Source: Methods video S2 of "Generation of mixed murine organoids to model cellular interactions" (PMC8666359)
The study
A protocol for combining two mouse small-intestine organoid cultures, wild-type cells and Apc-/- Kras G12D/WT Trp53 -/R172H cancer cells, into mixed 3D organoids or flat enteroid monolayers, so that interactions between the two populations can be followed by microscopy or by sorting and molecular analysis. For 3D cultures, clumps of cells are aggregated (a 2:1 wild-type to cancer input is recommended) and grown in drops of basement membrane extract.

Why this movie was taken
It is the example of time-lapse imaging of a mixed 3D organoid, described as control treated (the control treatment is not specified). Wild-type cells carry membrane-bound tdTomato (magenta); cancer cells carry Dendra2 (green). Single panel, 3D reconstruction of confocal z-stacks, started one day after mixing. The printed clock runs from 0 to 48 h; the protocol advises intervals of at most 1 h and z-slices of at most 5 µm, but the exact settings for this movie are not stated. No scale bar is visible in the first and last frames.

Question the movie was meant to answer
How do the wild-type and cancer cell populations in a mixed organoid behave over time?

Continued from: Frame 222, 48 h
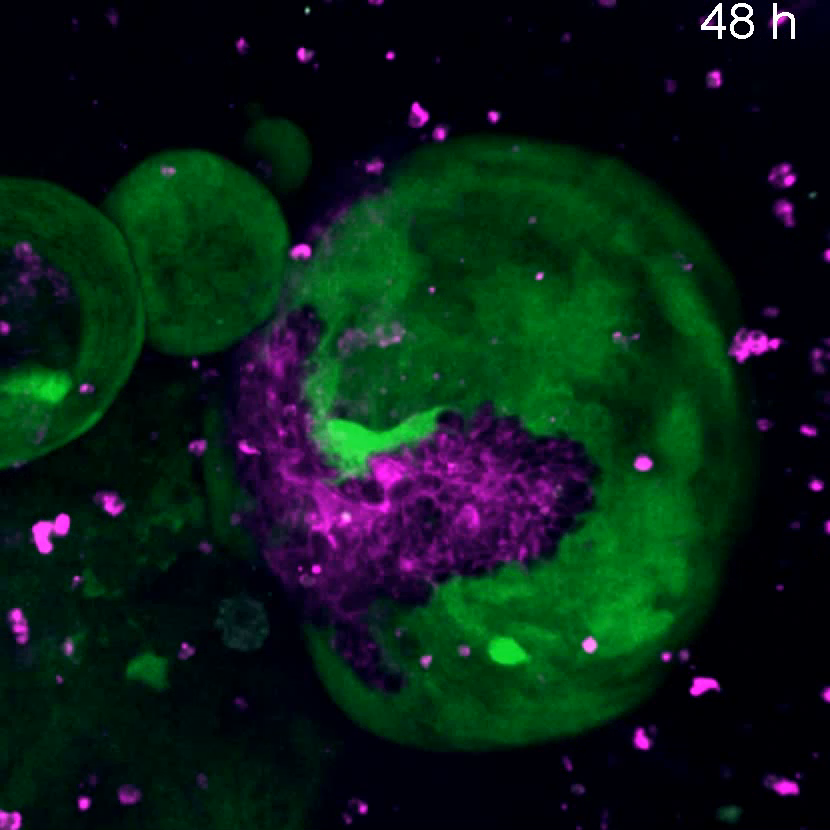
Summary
The wild-type and cancer cells share one epithelial wall around a fluid-filled lumen, so cell shape follows both luminal pressure and cell-generated forces. Probably driven by fluid secretion, the cyst's diameter more than doubles by 38 h, with a deflation at 12 h that reverses by 18 h. As the wall stretches, the dense wild-type patch opens into a net of tdTomato outlines and grows from about half to two-thirds of the visible wall by 8 h. It then holds roughly 60-70% until 39 h, while both populations' areas grow. Their border advances, retreats and buckles repeatedly, yet the populations stay largely segregated.

Inflation stops at 38-39 h, and the wild-type patch retreats from about 40 h. Its outlines become smaller and denser as Dendra2 epithelium spreads along the base, cuts the patch's upper neck at 44 h and lines its outer flank. The cyst deflates again, mostly by 46 h, leaving wild-type cells in a compact patch at 48 h. Contraction, cell loss, cancer spreading and rotation could each contribute. Neighbouring cancer cysts swell and shrink on their own schedules, so volume changes need no mixed wall.

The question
The movie answers the question partly. It shows that both populations persist for 48 h in one organoid, as adjoining sheets with a mobile border rather than a thorough mixture (0, 10, 25, 39 and 48 h). Wild-type cells hold about half the visible wall at 0 h, 60-65% at 39 h, half at 42 h, 40% at 45 h and just over a quarter at 48 h. The fall from 40 to 45 h happens at nearly constant cyst size, so deflation cannot explain it. The wall also turns by about 20° between 42 and 48 h, which could hide up to about half of the loss in that time. Late displacement by cancer cells fits the rest, and it agrees with earlier work on these cell types, where wild-type cells fell from about 40% to 10% of mixed organoids between days 1 and 4, through a process that needs apoptosis (PMC8278394). This movie gives no cell counts, death marker or pure wild-type organoid followed for comparison, and it follows one mixed organoid, so by itself it does not establish competition or its mechanism.

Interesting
1. Wild-type retreat begins as inflation stops and well before the second deflation. Luminal pressure may normally hold wild-type cells spread against their own contractility or a spreading cancer wall; apoptotic loss is the main alternative. I am fairly sure of the timing, less of the cause. Test by puncturing cysts or driving swelling with forskolin, with and without myosin or caspase inhibition, while counting labelled nuclei.

2. The mixed cyst loses roughly 40% of its volume twice, and refills after the first loss. This suggests rupture and resealing, perhaps at the border between populations. I am confident of the deflation, unsure of the breach. Test with a fluorescent dextran in the lumen, minute-scale imaging and junction markers, comparing pure with mixed cysts.

3. A Dendra2 cell beside the wild-type rosette rounds, blebs and disappears among specks (31–39 h). Elimination running both ways would explain it, but chance death is more likely: in monolayers of the same mix, apoptosis rose in wild-type cells and not in cancer cells (PMC8278394). My confidence is low. Test with a caspase reporter, comparing cancer-cell death at borders and in the interior.

